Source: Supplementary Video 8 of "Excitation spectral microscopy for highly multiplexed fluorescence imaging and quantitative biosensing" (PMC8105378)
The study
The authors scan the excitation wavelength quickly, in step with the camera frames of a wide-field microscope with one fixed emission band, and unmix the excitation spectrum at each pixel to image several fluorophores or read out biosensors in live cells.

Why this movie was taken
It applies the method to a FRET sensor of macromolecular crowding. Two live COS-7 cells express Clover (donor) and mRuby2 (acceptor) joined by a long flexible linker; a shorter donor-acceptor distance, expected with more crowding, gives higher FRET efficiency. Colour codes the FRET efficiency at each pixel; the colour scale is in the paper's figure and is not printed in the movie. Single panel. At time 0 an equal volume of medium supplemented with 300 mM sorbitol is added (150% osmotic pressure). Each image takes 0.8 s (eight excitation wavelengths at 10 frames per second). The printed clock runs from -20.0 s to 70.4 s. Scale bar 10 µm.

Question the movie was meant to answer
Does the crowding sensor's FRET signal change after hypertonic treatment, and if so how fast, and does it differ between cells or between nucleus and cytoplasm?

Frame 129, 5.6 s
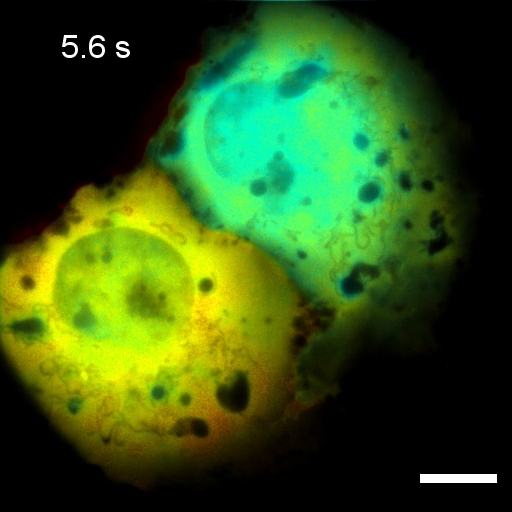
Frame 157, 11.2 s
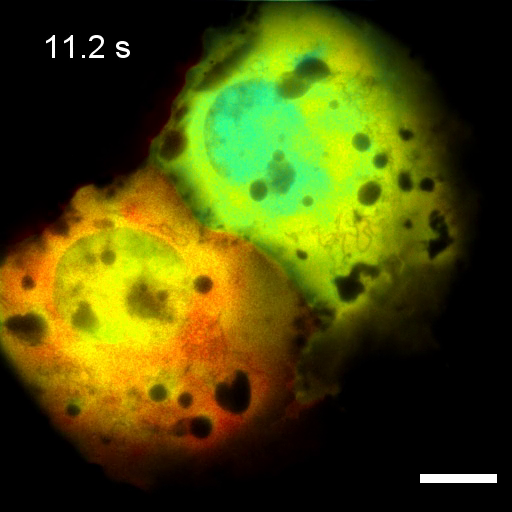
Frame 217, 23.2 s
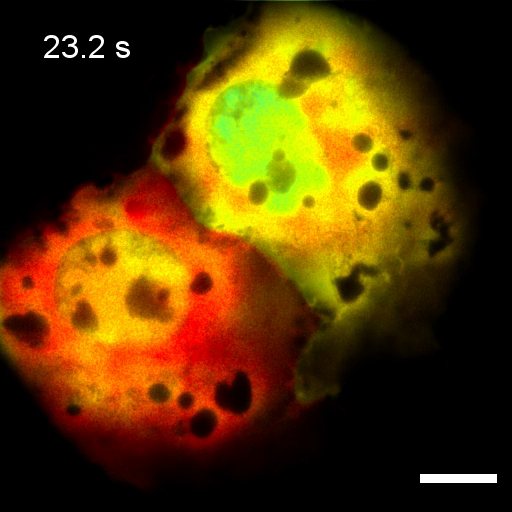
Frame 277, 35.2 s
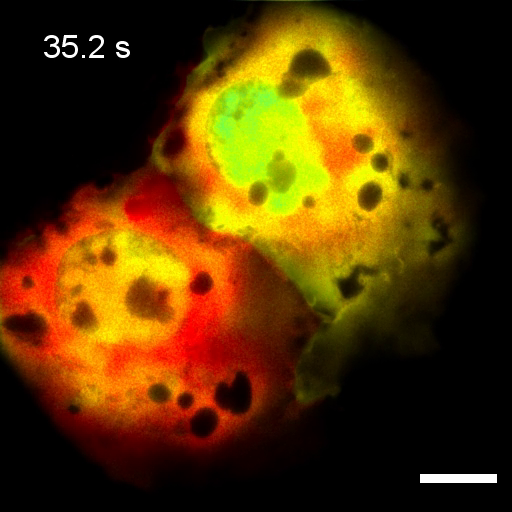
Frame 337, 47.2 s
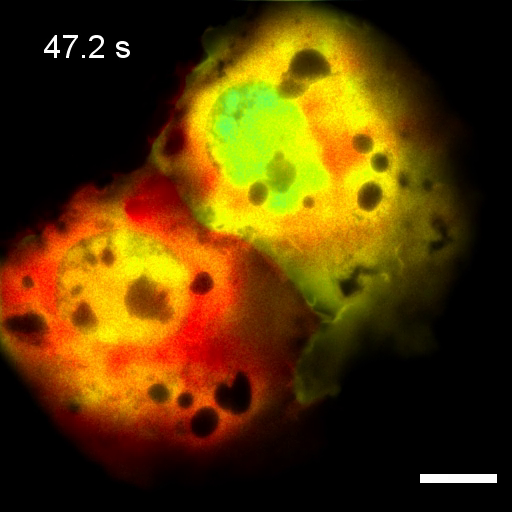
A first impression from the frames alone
Sorbitol creates a nuclear-cytoplasmic FRET difference that was almost absent at baseline. Nucleus and cytoplasm read nearly alike until -2.4 s. By 11.2 s they have separated in both cells, and they remain apart to 70.4 s. Small solutes and water pass nuclear pores, so equal osmolarity does not explain an unequal response. Macromolecular osmotic properties, chromatin and lamina mechanics, or local ions and pH may differ. The plateau disfavours a mere delay. The map may be revealing a difference in compressibility that baseline FRET does not predict.

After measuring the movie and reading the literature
Sorbitol splits nucleus from cytoplasm in crowding signal
In both of the two cells filmed, a crowding sensor that read almost the same in nucleus and cytoplasm rose only about 60% as much in the nucleus after sorbitol was added, and the gap lasted to the end of the movie at 70 s; the source paper already reports and plots this.

The cause of this split cannot be tested from the movies: there are no volumes, no optical sections, no crowding-insensitive linker and no pH or ion control. What can be tested is whether the split is real, and it is, in 2 of 2 cells.

Before sorbitol the crowding sensor reads nearly the same in nucleus and cytoplasm. The nucleus is lower by only 0.0005-0.0013 in FRET efficiency, a small but consistent offset. Within about 4 s of sorbitol the compartments part. In boxes like those of the paper the gap is about 0.022 by 11.2 s and 0.031 and 0.028 at 69 s. Whole-nucleus measures give a smaller gap of 0.018-0.020, with the nucleus rising 61% and 64% as much as the cytoplasm around it. Absolute values depend on a colour calibration read from Fig. 4g; raw hue shows the split without it.

The cytoplasm is itself uneven, so I placed nucleus-shaped patches across it. None of 34 in cell 1 or 12 in cell 2 stood out as much as the nucleus. Brightness matching keeps the gap and colour clipping could only hide part of it.

Is the nucleus just late? A full-size but delayed cytoplasmic trace fits badly; a trace scaled to 0.57 or 0.68 fits five to ten times better. Cell 2 also needs a 2 s delay, cell 1 none. So the reader is right that the plateau disfavours a mere delay, and the paper's 'slower' keeps some support. 

'Compressibility' goes further than the data. In the hypotonic movie the nucleus changes more than the cytoplasm in 2 of 2 cells, so a uniformly more resistant nucleus does not fit. Elsewhere, RPE1 compartments shrink together and eGFP lifetime falls equally in N2a nuclei and cytoplasm. I favour a smaller rise in effective nuclear crowding, at about 50%; a compartment-dependent sensor response or photophysics remain open.

The observation is not new. The paper states that nuclear signals rose slower and reached lower final increases, about 0.03 against 0.05, and Fig. 4e,g plot these cells. The supplement adds nothing on this sensor. What remains is a small point on wording: most of the gap up to 70 s is a lower end point, not a delay. I score it low.

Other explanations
(a) Equal volume change but a different sensor response in each compartment, as crowders differ (chromatin and RNA against ribosomes, protein, organelles): about 25%. For: joint volume loss in another cell type; the asymmetry in the hypotonic movie does not fit one stiffness. Against: near-equal baselines would be a coincidence. 
(b) Fluorophore photophysics (pH, ions, refractive index): about 15%. For: no insensitive-linker control. Against: no compartment-specific change was measured; small ions exchange through pores (established knowledge). Neither is a test. 
(c) Wide-field optics, thickness, focus or clipping as the cause: under 5%. Against: checks. Light from cytoplasm above and below the nucleus should dilute the gap (inference). Brightness is only a proxy for thickness. 
(d) Delay only: under 5% within 70 s. 
(e) Ordinary cytoplasmic unevenness: under 3% as the whole cause, but it contributes to the size of the gap in cell 1.

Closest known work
Nearest: PMC8105378 (source, opened): same observation in the same two cells. What is left is only the fit showing that a lower gain, not a delay, accounts for most of the gap up to 70 s; the paper already gives the lower final increase. 
PMC10363123 (passages opened): eGFP lifetime under 290 mM NaCl in N2a cells falls 0.11 ns in both compartments; different probe, cell and osmolyte, and no split. 
PMC10850064 (passages opened): RPE1 nuclear and cytoplasmic volumes fall together, negligible N/C change, 2 min resolution; it cites Finan and coworkers that nuclear swelling saturates under hypo-osmotic shock. 
PMC11581439 (passages opened): EGFP moves faster in the NIH/3T3 nucleus at isotonicity, and similarly in both compartments under hypertonicity, so the contrast shrinks instead of appearing; FRAP, not FRET. 
PMC12356907 (abstract; only a methods passage matched): nucleus less dense than cytoplasm with conserved ratio; related, different measurement. 
PMC8440526 (passages opened): SED1 osmotic FRET sensor; no nucleus-cytoplasm comparison in those passages. 
PMC12676226 (keyword search of text, no match). Murade and Shubeita 2019, a crowding sensor comparing cytoplasm and nucleoplasm by its title, was seen only in a reference list and not opened.

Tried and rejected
Delay only: rejected to 70 s, though a 2 s delay improves cell 2. Half-rise times depend on the reference used and are not a safe measure: from the post-change minimum the nucleus is earlier in cell 1 (6.4 vs 8.8 s), from baseline it is later (12.0 vs 10.4 s); in cell 2 it is later by either (12.8 vs 8.8 or 9.6 s). Thickness and brightness: not the cause. Clipping: not the cause. Ordinary cytoplasmic patchiness: no like-shaped patch matches the nucleus. Nuclear area as volume: not pursued, since a wide-field outline is not a volume. Bleaching of FRET: not separable. My hypotonic hue boxes were not calibrated to FRET, cell 3 boxes differed at baseline, and in cell 4 one box fell almost as far as the nucleus at first (0.525 to 0.649 vs 0.529 to 0.663); the nucleus-larger statement there rests on Fig. 4h. Literature searches found no earlier sensor-based split under hypertonic stress, but cover openly licensed titles and abstracts only.

